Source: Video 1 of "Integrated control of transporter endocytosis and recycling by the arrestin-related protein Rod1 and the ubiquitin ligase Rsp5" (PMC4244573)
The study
The authors use live imaging in a microfluidics chamber to follow nutrient transporters in Saccharomyces cerevisiae when the carbon source changes, and test what the arrestin-related protein Rod1, an adaptor of the ubiquitin ligase Rsp5, does in this.

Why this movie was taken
It compares wild-type cells and cells lacking ROD1 (rod1Δ) in the same field. Both express Stl1-GFP, a tagged glycerol/proton symporter, after growth in lactate/glycerol medium. Only the rod1Δ cells were pre-stained with the vital dye CMAC (blue; used elsewhere in the paper to stain vacuoles), so unstained cells are wild type. Panels: left, CMAC; middle, Stl1-GFP (green); right, merge. Spinning-disk confocal, denoised. Printed labels read 0 min LAC/GLY in the first frame and 30 min +GLC (glucose) in the last; 31 frames, so probably about one per minute. The caption says 20 min after glucose, which differs from the printed clock. No scale bar is visible.

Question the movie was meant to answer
Where is Stl1-GFP in the cells before and after glucose is added, and does this differ between wild-type and rod1Δ cells?

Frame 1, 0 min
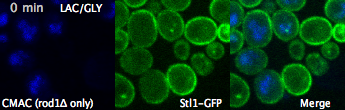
These yeast cells are growing on lactate and glycerol, and they take up glycerol through Stl1, a plasma-membrane symporter driven by the proton gradient. Glucose makes this carrier dispensable. From other work, glucose represses STL1 expression [PMC2989305], and many yeast transporters are removed when Rsp5 ubiquitylates them, often through an arrestin-related adaptor. The tagged cargo is then endocytosed, sorted through endosomes and degraded in the vacuole. The experiment asks whether Stl1 needs Rod1 for this removal, with wild-type and rod1Δ cells receiving the same medium change side by side.

Before glucose, both genotypes hold Stl1-GFP at the cell surface, seen as a continuous rim. The amount varies widely: several unstained wild-type cells have the strongest rims, while the CMAC-marked rod1Δ cells range from nearly as strong, in a cell cut by the field edge, to faint. Each cell is therefore best compared with its own starting level. The CMAC-stained lobes, presumably vacuoles, show no matching accumulation of GFP. A few cells of both genotypes contain a single internal punctum, probably an endosomal or Golgi compartment carrying Stl1 in basal recycling, turnover or delivery; one frame cannot tell which. The diffuse interior haze may be partly autofluorescence or out-of-focus signal.

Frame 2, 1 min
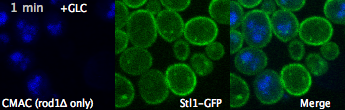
Glucose has now reached the chamber, but neither genotype has yet cleared Stl1 from its surface. The strongly labelled wild-type cells and the CMAC-marked rod1Δ cells keep continuous Stl1-GFP rims close to their starting levels, and the CMAC-stained lobes have gained no matching GFP. This is expected so early: in other yeast transporters, glucose signalling, Rsp5-dependent ubiquitylation and endocytosis take minutes to deplete the surface pool visibly. Repressing STL1 transcription would not by itself remove carriers already in the membrane.

The internal puncta have changed in both genotypes. A wild-type cell shows a clearer spot just inside its membrane, while another unstained cell and a rod1Δ cell have lost or dimmed theirs. These are probably mobile endosomal or Golgi compartments crossing the thin focal plane, so a single new spot is not evidence of induced endocytosis. One very bright unstained cell has left the field, probably displaced by the medium change, so its missing signal does not reflect Stl1 degradation.

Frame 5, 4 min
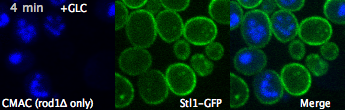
Four minutes into glucose, both genotypes still keep most of their Stl1 at the plasma membrane. The strongly labelled wild-type cells and the CMAC-marked rod1Δ cells retain continuous rims with no clear stepwise loss, so any Rod1-dependent difference has yet to appear. What does fall is the diffuse interior signal, by about a third from its starting level in the central rod1Δ cells and about a quarter in the strongly labelled wild-type cells. Because both genotypes share it, this is probably fading autofluorescence, bleaching or a focus change rather than Rod1-dependent handling of Stl1.

Internal Stl1 puncta remain transient. One wild-type cell at the field edge has a spot that dims and then brightens again, and two other wild-type cells show small spots at 4 min, possibly early endosomes, though similar spots came and went before. Puncta beside the vacuole in two rod1Δ cells have faded.

The rod1Δ vacuoles are changing shape: one cell's lobes give way to a single compact body, while another's spread into several small ones. Fusion, fission or movement through the optical slice could explain this, and unstained wild-type vacuoles offer no comparison. One rod1Δ cell beside this group has left the field.

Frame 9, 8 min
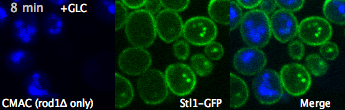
Between 5 and 8 min, wild-type cells begin moving Stl1 into internal compartments, the first sustained difference between the genotypes. One strongly labelled wild-type cell goes from a couple of spots at 5 min to a cluster of bright puncta at 8 min. A small unstained neighbour gains a bright spot at 6 min and still has one at 8 min, and another strongly labelled wild-type cell shows two bright puncta at 8 min, after one weaker spot at 7 min. These are probably endosomes collecting carriers internalised from the surface. The wild-type edge cell shows only its earlier kind of waxing and waning spot, so timing varies.

The wild-type rims are only about a tenth dimmer than at 1 min, no more than in some rod1Δ cells, so the internal puncta become visible before any Rod1-dependent loss from the surface can be measured.

The rod1Δ cells keep their rims and build no comparable puncta, with only faint, passing specks in one or two. This fits a need for Rod1, but could mean blocked internalisation or rapid recycling to the surface. Weak labelling could hide puncta in the faintest cells, but two brightly rimmed rod1Δ cells at the field edge form no cluster either.

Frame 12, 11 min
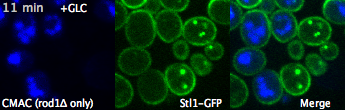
The responding wild-type cells are rapidly enlarging their internal Stl1 pool. In both strongly labelled cells the punctate signal nearly doubles between 8 and 10 min, while none builds in the rod1Δ cells. In one, the cluster resolves into several bright, separate puncta by 9-10 min and fewer by 11 min. In the other, an irregular bright patch at 10 min becomes a large spot by 11 min, with a second bright one elsewhere in the cell. This probably reflects endosomes receiving more cargo and clustering or fusing as they mature, although movement through the focal plane also changes their number and brightness.

Wild-type rims remain continuous, about 15% below their early level, and no diffuse GFP has filled a vacuole-sized space, so delivery to the vacuole is not yet evident. The edge cell's spot brightens at 9 min and then disappears, so it still shows no sustained response. The small neighbour's spot vanishes at 10 min and returns near the membrane at 11 min, so its signal is intermittent in this optical slice.

The rod1Δ cells keep their rims and form no comparable puncta while their vacuoles keep shifting shape, extending the genotype difference.

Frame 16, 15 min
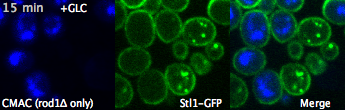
Wild-type cells keep moving Stl1 inward, and the surface pool is now shrinking as the internal pool persists. The rims of the two strongly labelled cells have fallen to roughly three-quarters of their early level, though still continuous, while rod1Δ rims stay near theirs; this difference argues against bleaching as the cause. The small neighbour carries a spot in every frame and ends with a larger, brighter one, probably an endosome still gaining cargo. The edge cell's rim is dimming too, and it shows faint internal spots from 12 min on, so its surface loss precedes any bright internal body.

The compartments keep rearranging: one strongly labelled cell goes from two large spots to several smaller ones, then to an irregular bright cluster with others around it. Clustering, separation and movement through focus all remain possible, so gathering into large bodies is not a one-way step. No vacuole-sized GFP filling is evident, so degradation is not yet shown.

The rod1Δ cells hold their rims without lasting puncta, strengthening the case that Rod1 promotes Stl1 internalisation, although rapid recycling is not excluded.

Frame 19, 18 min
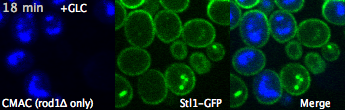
The wild-type cells are still routing internalised Stl1 through mobile compartments, and the edge cell has now clearly joined in: its faint spot brightens each minute into a compact, elongated body, later than in the strongly labelled cells. In one strongly labelled cell, the irregular cluster becomes a row of large puncta at 17 min, then a tighter central group. These are probably late endosomes, perhaps gathered against the vacuole, which is unmarked in wild-type cells.

The other strongly labelled cell loses its puncta stepwise, leaving only a faint interior patch at 18 min. The endosomes may have fused with the vacuole or left the focal plane; without a vacuole-sized GFP signal, degradation remains unproven. The small neighbour's spot nearly disappears at 16 min and returns, showing how readily single compartments can drop from view.

Rims in the three responding large wild-type cells persist but have fallen to roughly two-thirds of their early level, so surface clearance is under way and incomplete. The rod1Δ cells keep their rims and gain no bright puncta, although their vacuoles continue to change shape, so the genotype difference holds.

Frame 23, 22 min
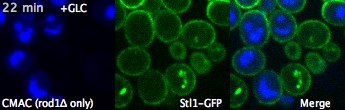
The wild-type cells keep losing Stl1 from the surface while they hold internalised carrier in mobile compartments. By 22 min the most punctate cell's rim is down to about half its early level and the other strongly labelled cell's to about two-thirds, while rod1Δ rims change little. In the most punctate cell, the central group merges into a chain at 19 min, with a separate spot near the membrane, then separates and settles into an arc by 21-22 min. Late endosomes lined up along an unmarked vacuole would probably look like this, but no GFP fills a vacuole-sized space. The edge cell keeps its compact, elongated body throughout.

The other strongly labelled cell regains small, faint spots from 19 min, so its internal pool is not finished. With its rim still falling, these could be newly internalised cargo, or older endosomes returning to focus. The small neighbour's spot is bright through 20 min, fades at 21 min and is gone at 22 min, too brief an absence to imply degradation.

The rod1Δ cells keep their rims, with at most a passing faint speck, while their vacuoles continue remodelling. Rod1 loss therefore still looks like a sustained block to internal accumulation and surface clearance rather than a short delay.

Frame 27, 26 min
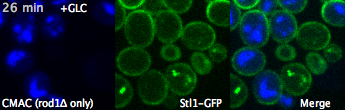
The wild-type cells are still clearing Stl1 from the surface and handling it in compartments that gather and separate within minutes. In the most punctate cell, the arc draws together into two large bodies by 25 min; by 26 min the upper one is an irregular, branched cluster and the lower one is dimmer. Reversal this quick favours late endosomes clustering and coming apart, or turning in the focal plane, over irreversible fusion. The edge cell keeps its compact body.

The other strongly labelled cell shows small spots, some near the membrane, at 23 and 25 min, but none clearly at 26 min. These could be early endosomes from continuing internalisation, since its rim has now fallen to about 60% of its early level; the most punctate cell's is below half. The small neighbour regains a bright spot at 24-25 min that then dims. No vacuole-sized GFP filling appears.

The rod1Δ cells keep their rims without lasting puncta. In one, a CMAC-stained band gives way to small, dimmer bodies, through vacuole fragmentation or focal movement, so continued vacuole remodelling is not accompanied by Stl1 accumulation inside.

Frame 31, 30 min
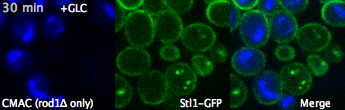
Thirty minutes into glucose, the three responding large wild-type cells have lost about half or more of their surface Stl1, while still carrying some in mobile compartments, probably endosomes. In the most punctate cell, the branched cluster at 26 min is already separate spots at 27 min and ends as two small groups, supporting reversible clustering or turning through focus over fusion into one body. Its internal signal is lower than at 25 min even as its rim keeps falling, as expected if cargo leaves for degradation, though movement out of the slice is not excluded. The edge cell's compact body dims from 28 min; no vacuole-sized signal replaces it, so delivery is not shown. The other strongly labelled cell forms brief spots, clearest at 28 min. Two small unstained cells contain puncta by 30 min, but one of them and a third small unstained cell keep rims near their early level, so the response is not uniform.

The central rod1Δ cells keep most or all of their rim signal without lasting puncta, even as one cell's two vacuolar lobes give way to a single body. Rod1 is thus needed for normal glucose-induced internal accumulation and surface clearance of Stl1. Its ubiquitylation by Rsp5 and its degradation are not shown here.

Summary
Yeast growing on lactate and glycerol import glycerol through Stl1, a proton-coupled carrier in the plasma membrane. Glucose makes it dispensable. In other work, arrestin-related adaptors guide Rsp5 to many such carriers, marking them for endocytosis and vacuolar degradation.

At 0 min both genotypes hold Stl1-GFP mainly at the surface, with variable amounts and occasional puncta. Little changes at the surface through 4 min. Between 5 and 8 min, strongly labelled wild-type cells begin accumulating Stl1 in internal compartments, probably endosomes, and this pool nearly doubles by 10 min. Their rims then fall steadily, to roughly three-quarters of the early level at 15 min and 40-55% at 30 min. Another wild-type cell responds later, forming a compact body by 18 min that dims from 28 min. The compartments gather and separate repeatedly, and some wild-type cells still contain them at 30 min. The central rod1Δ cells keep roughly 80% or more of their rim signal and build no lasting puncta, although their vacuoles change shape.

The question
Before glucose, Stl1-GFP lies mainly at the plasma membrane in both genotypes (0 min). Afterwards, the larger wild-type cells move part of it into puncta and lose about half or more of their surface signal, whereas rod1Δ cells retain it (compare 0 with 15, 22 and 30 min). The movie answers the localisation question clearly for this field: normal glucose-induced internal accumulation and surface clearance of Stl1 need Rod1. Bleaching cannot explain the difference, since rod1Δ rims lose far less, and neither can weak labelling, since two brightly rimmed rod1Δ cells at the field edge gain no lasting puncta. The mechanism is only partly addressed. Blocked internalisation is the simplest reading; in the study's companion movie, rod1Δ cells do form Jen1-GFP puncta from about 6 min, so such cells can internalise another carrier visibly. In other work Jen1 internalisation is only partly impaired without Rod1, because Bul1 also acts [PMC6387238]. Rapid recycling, ubiquitylation and vacuolar degradation of Stl1 are not tested, and few cells are shown.

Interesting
1. Wild-type cells respond at different times and to different extents: three large cells lose about half or more of their rim, while two small unstained cells keep theirs for 30 min, one without clear puncta. Stl1 level, cell age or Rod1 activity could set this, or the slice may graze small cells near their tops. The variation is clear, its cause unknown. Tracking many cells in z-stacks with tagged Rod1 and bud-scar staining would test this.

2. Internal compartments persist for over 20 min, clustering and separating without visible vacuolar filling, whereas wild-type Jen1-GFP in the companion movie has largely left the surface by about 15 min and spreads into larger internal masses by 20-30 min. The two strongly labelled cells nevertheless lose about 40-45% of their in-slice Stl1 signal by 30 min, more than the rod1Δ cells, so some may be degraded. Slow late-endosome exit, or new internalisation replenishing the pool, could explain the persistence. I am moderately confident, because single planes hide movement. Z-stacks with endosome and vacuole markers, plus immunoblots for free GFP, would test it.

3. The hazy interior signal falls early in both genotypes, by about 40% in the four central rod1Δ cells and 30% in the strongly labelled wild-type cells by 8 min, and makes faint rod1Δ rims look sharper. Falling autofluorescence, bleaching or focus could explain this; delivery of Stl1 to the surface is less likely, since most rod1Δ rims do not rise. My confidence in the cause is low. Untagged controls would help separate these.

